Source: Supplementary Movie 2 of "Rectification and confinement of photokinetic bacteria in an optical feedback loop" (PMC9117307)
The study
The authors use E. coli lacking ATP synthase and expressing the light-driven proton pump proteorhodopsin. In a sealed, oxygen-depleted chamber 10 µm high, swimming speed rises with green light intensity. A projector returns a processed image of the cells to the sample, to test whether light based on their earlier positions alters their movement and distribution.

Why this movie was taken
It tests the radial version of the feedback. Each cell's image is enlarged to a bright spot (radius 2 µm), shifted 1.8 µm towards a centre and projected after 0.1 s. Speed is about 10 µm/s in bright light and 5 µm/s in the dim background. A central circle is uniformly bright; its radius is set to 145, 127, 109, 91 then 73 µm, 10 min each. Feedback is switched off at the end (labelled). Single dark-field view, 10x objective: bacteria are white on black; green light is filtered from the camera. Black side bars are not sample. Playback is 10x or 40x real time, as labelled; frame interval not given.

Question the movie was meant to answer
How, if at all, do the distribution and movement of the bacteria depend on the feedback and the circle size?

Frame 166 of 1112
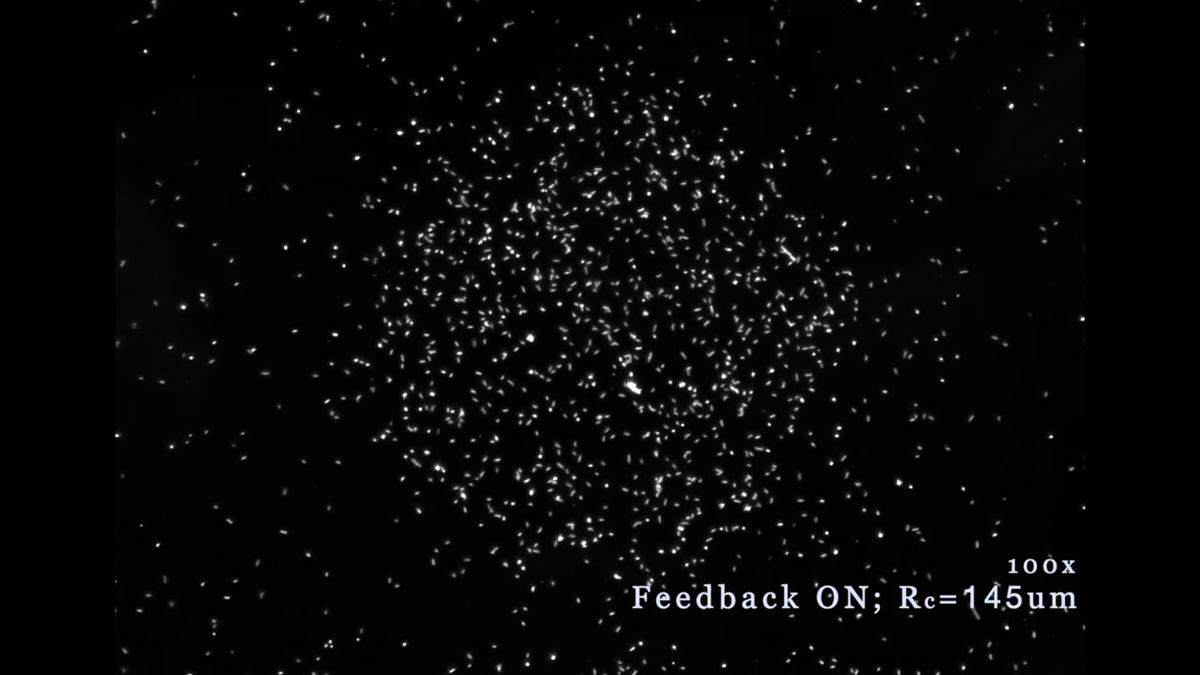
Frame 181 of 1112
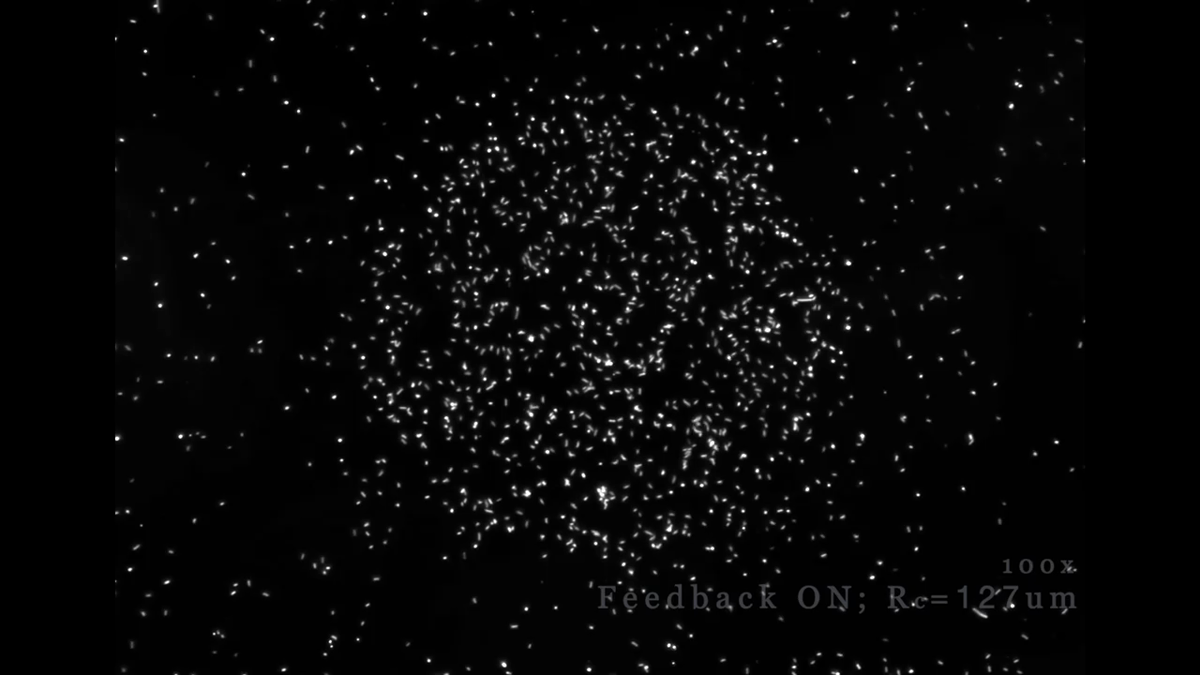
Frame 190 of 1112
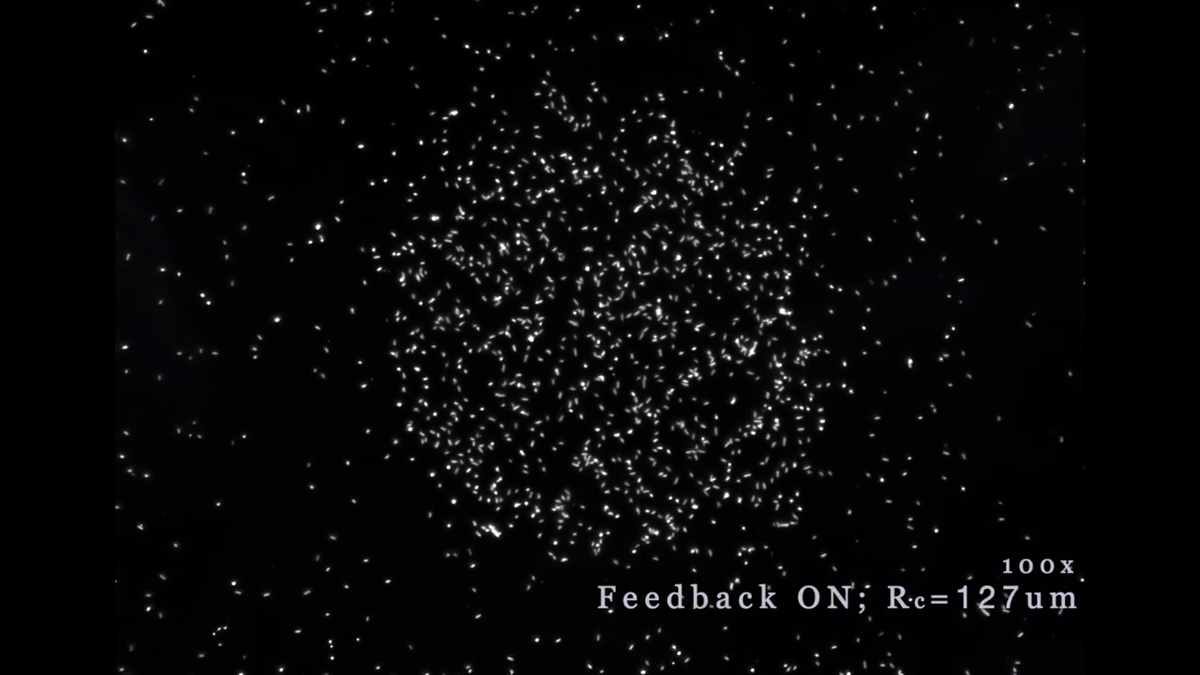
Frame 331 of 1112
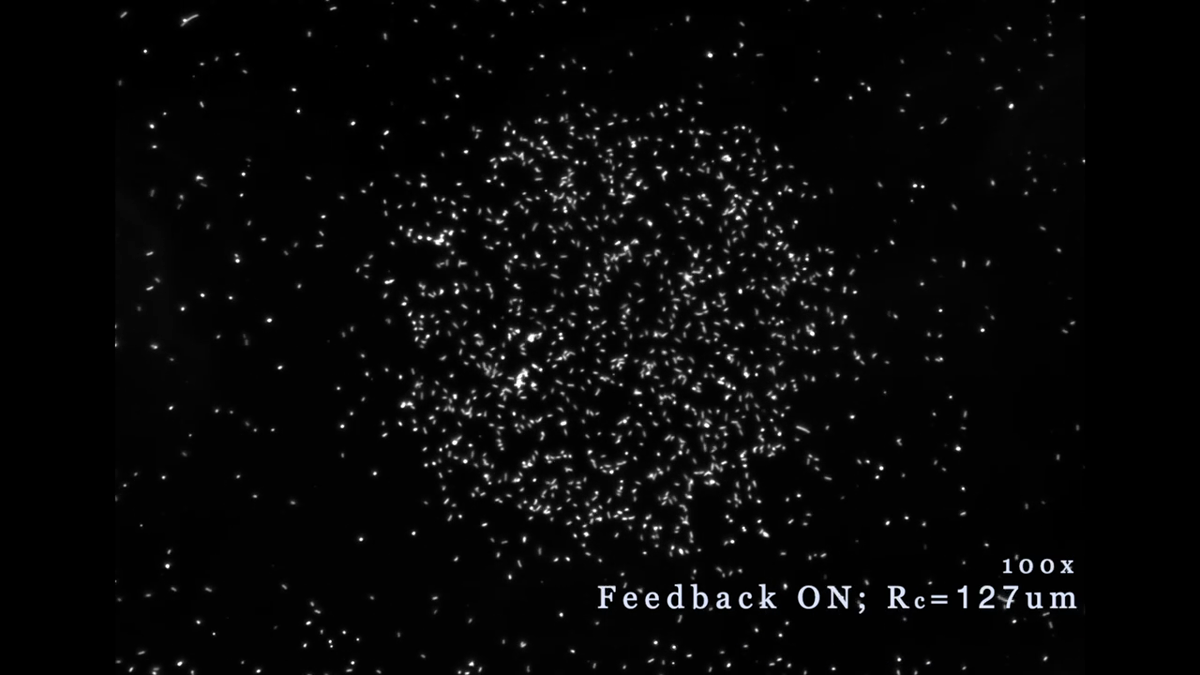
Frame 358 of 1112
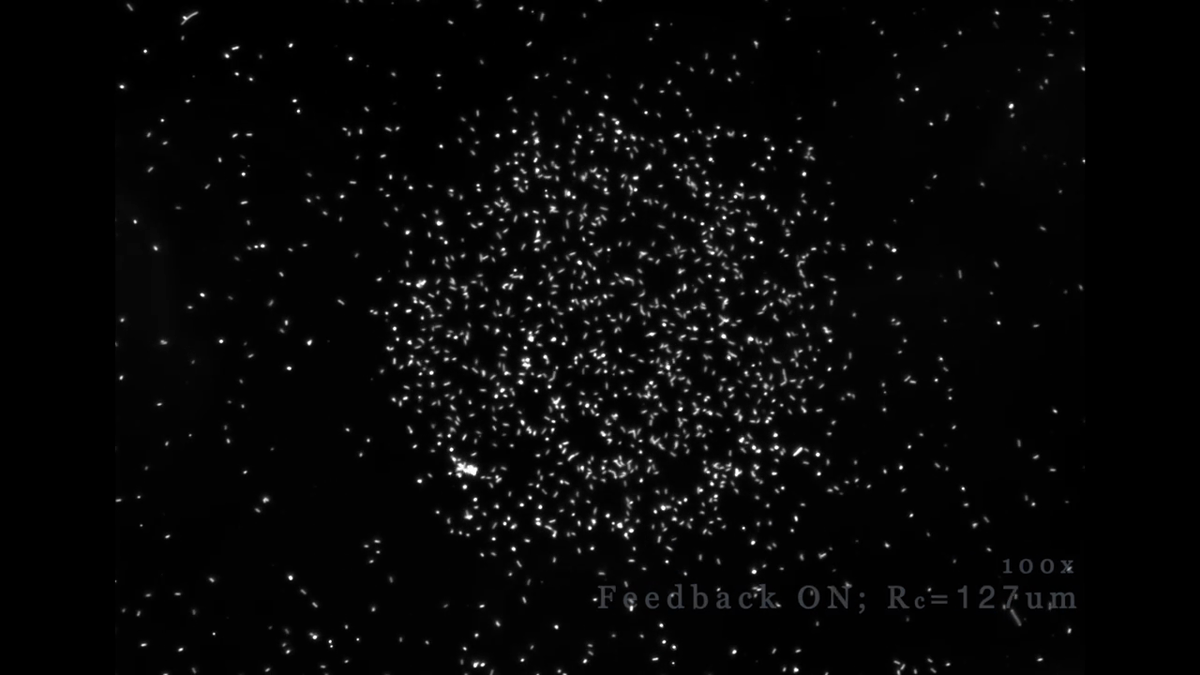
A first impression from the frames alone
The bacterial disc outgrows the lit circle, more so at each reduction. If heading-dependent speed alone set the edge, the overhang beyond the circle should stay roughly constant. Instead the notes put the half-density rim about 22, 25, 28, 31 and 36 µm outside circles of 145, 127, 109, 91 and 73 µm, and the edge softens. The surround is not visibly drained further as the circle shrinks. The feedback may therefore have a finite holding capacity. As cells crowd, their 2 µm bright spots overlap, outward-heading cells are lit by neighbours, and the speed bias fades. Alternatives are steric or hydrodynamic scattering, the geometry of a curved rim, and slow ageing of the culture or light path, because radius and elapsed time change together here.

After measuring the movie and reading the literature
Bacterial swarm spills further past smaller light circles
Each time the lit circle that gathers the swimming bacteria is made smaller, the swarm spills further past its edge; crowded cells lighting one another could be part of the reason, but the movie alone does not prove the cause.

Bacteria herded by light feedback should form a cloud whose edge depends only on how much faster cells swim inward than outward. Here the edge loosens at 4 of 4 reductions of the lit circle. With a scale that reproduces the paper's ridge positions to within a few micrometres, the half-density rim lies 26, 29, 32, 35 and 41 µm beyond circles of 145, 127, 109, 91 and 73 µm. The tail lengthens from 19 to 28 µm and the ridge at the circle's edge fades. Eight of eight sectors widen. This is seen, in one experiment; the cause is not.

The tests that would decide the cause cannot be run on these files: the same circle at several densities, reversed circle order, and a record of the projected light. In this movie smaller circles are also denser and later.

Some rivals can be weakened. In 4 of 4 later settings the overhang does not grow over ten minutes, so steady ageing fits poorly. Simulated non-interacting run-and-tumble cells show a flat overhang at all five radii, which speaks against curvature or short circles, the paper's partial reason for its poorer fits. Few pixels outside the rim stay bright, so stuck cells contribute little.

Crowding is the best remaining reading. When simulated cells may be lit by each other's spots, overhang rises with cell number at one circle size (26.0 to 31.4 µm) but barely differs between radii at equal density (28.1 and 29.0 µm). In Movie 3, at one circle, the interior level flattens while the cloud keeps widening, for 6 of 6 assumed centres.

Several results count against a full explanation. With 750 cells, nearer the estimated density, overlap gives only 3.4 to 5.6 µm of the observed 15 µm. A larger spot with slower response gives 7 µm but starts too wide. While the first circle filled, overhang hardly followed density. The simple spot model does not gather cells under Movie 3's settings. No hard capacity appears in Movie 2, whose interior grows denser at every step. Stray light, hydrodynamics or a richer overlap effect could supply the rest; none was measured.

The source paper plots these profiles in Fig. 4d and expects lower efficiency when cells come within a spot's width, but I found no statement that the overhang grows, and no density test. Feedback on light-driven colloids already corrects for overlapping beams. What is left as new is modest: a measured stepwise loosening, and simulations that point to density and not circle size.

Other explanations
Steric or hydrodynamic scattering (also density-dependent): 0.12, untested; the authors argue collisions rarely reorient cells in a 10 µm chamber and that density upsets the feedback first.
Stray or out-of-focus projected light rising with density: 0.15, untested; same family as spot overlap and could supply the missing part.
Curved rim, or circle not much larger than run length (the paper's partial reason for poorer fits): 0.08; non-interacting radial simulations are flat, but they use instant, full reorientation.
Ageing of cells or light path: 0.08; no upward drift within 4 of 4 settings, but order was never reversed.
Cells stuck outside the old rim: 0.05; persistently bright pixels in the 15-50 µm annulus are at most 0.5%, though this fraction and the low-percentile image do rise in the last setting (0.53%; 4.73 vs 3.07), partly crowding blur.
Mixed cell speeds without interaction: 0.04, by inference the wrong sign.
Measurement artefact: 0.03 for the trend; fitted centres move by 5-8 px, but sectors, clip levels and Fig. 4d agree.

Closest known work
PMC9117307 (source, opened): same data and a general expectation that crowding lowers efficiency; differs in offering a circle-size reason for poorer small-circle fits and in not stating the trend. This is the nearest.
PMC6089911 (passages opened): light-activated colloids under individual feedback; laser intensity adjusted to avoid speed changes from overlapping neighbour beams. Same overlap problem, corrected rather than measured; no retaining edge.
PMC6092124 (passages opened): proteorhodopsin E. coli density patterns blurred by slow light response, with steric/hydrodynamic limits in dense regions; no per-cell spots.
PMC6154969 (search entry only, a check, not opened): particles interacting through position feedback.
Left as new: the measured stepwise growth of overhang and the simulated separation of circle size from density.

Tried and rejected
Cell-count profiles with loosely fitted centres blurred the ridge; replaced by clipped mean-intensity profiles with refitted centres. Movie 3 decay lengths (51-83 µm) are not exponential tails and are not used. Simulating Movie 3's filling crashed once and then did not match: own-spot and overlap rules failed to gather cells, while the ideal rule gathered them with an overhang that falls as the cloud fills (97 to 25 µm), opposite to the movie. Single-run simulations with 900 cells overstate the crowding somewhat, so repeats with 750 cells were run. Swimming speeds were not tracked: kept frames are several seconds apart at 100x playback.

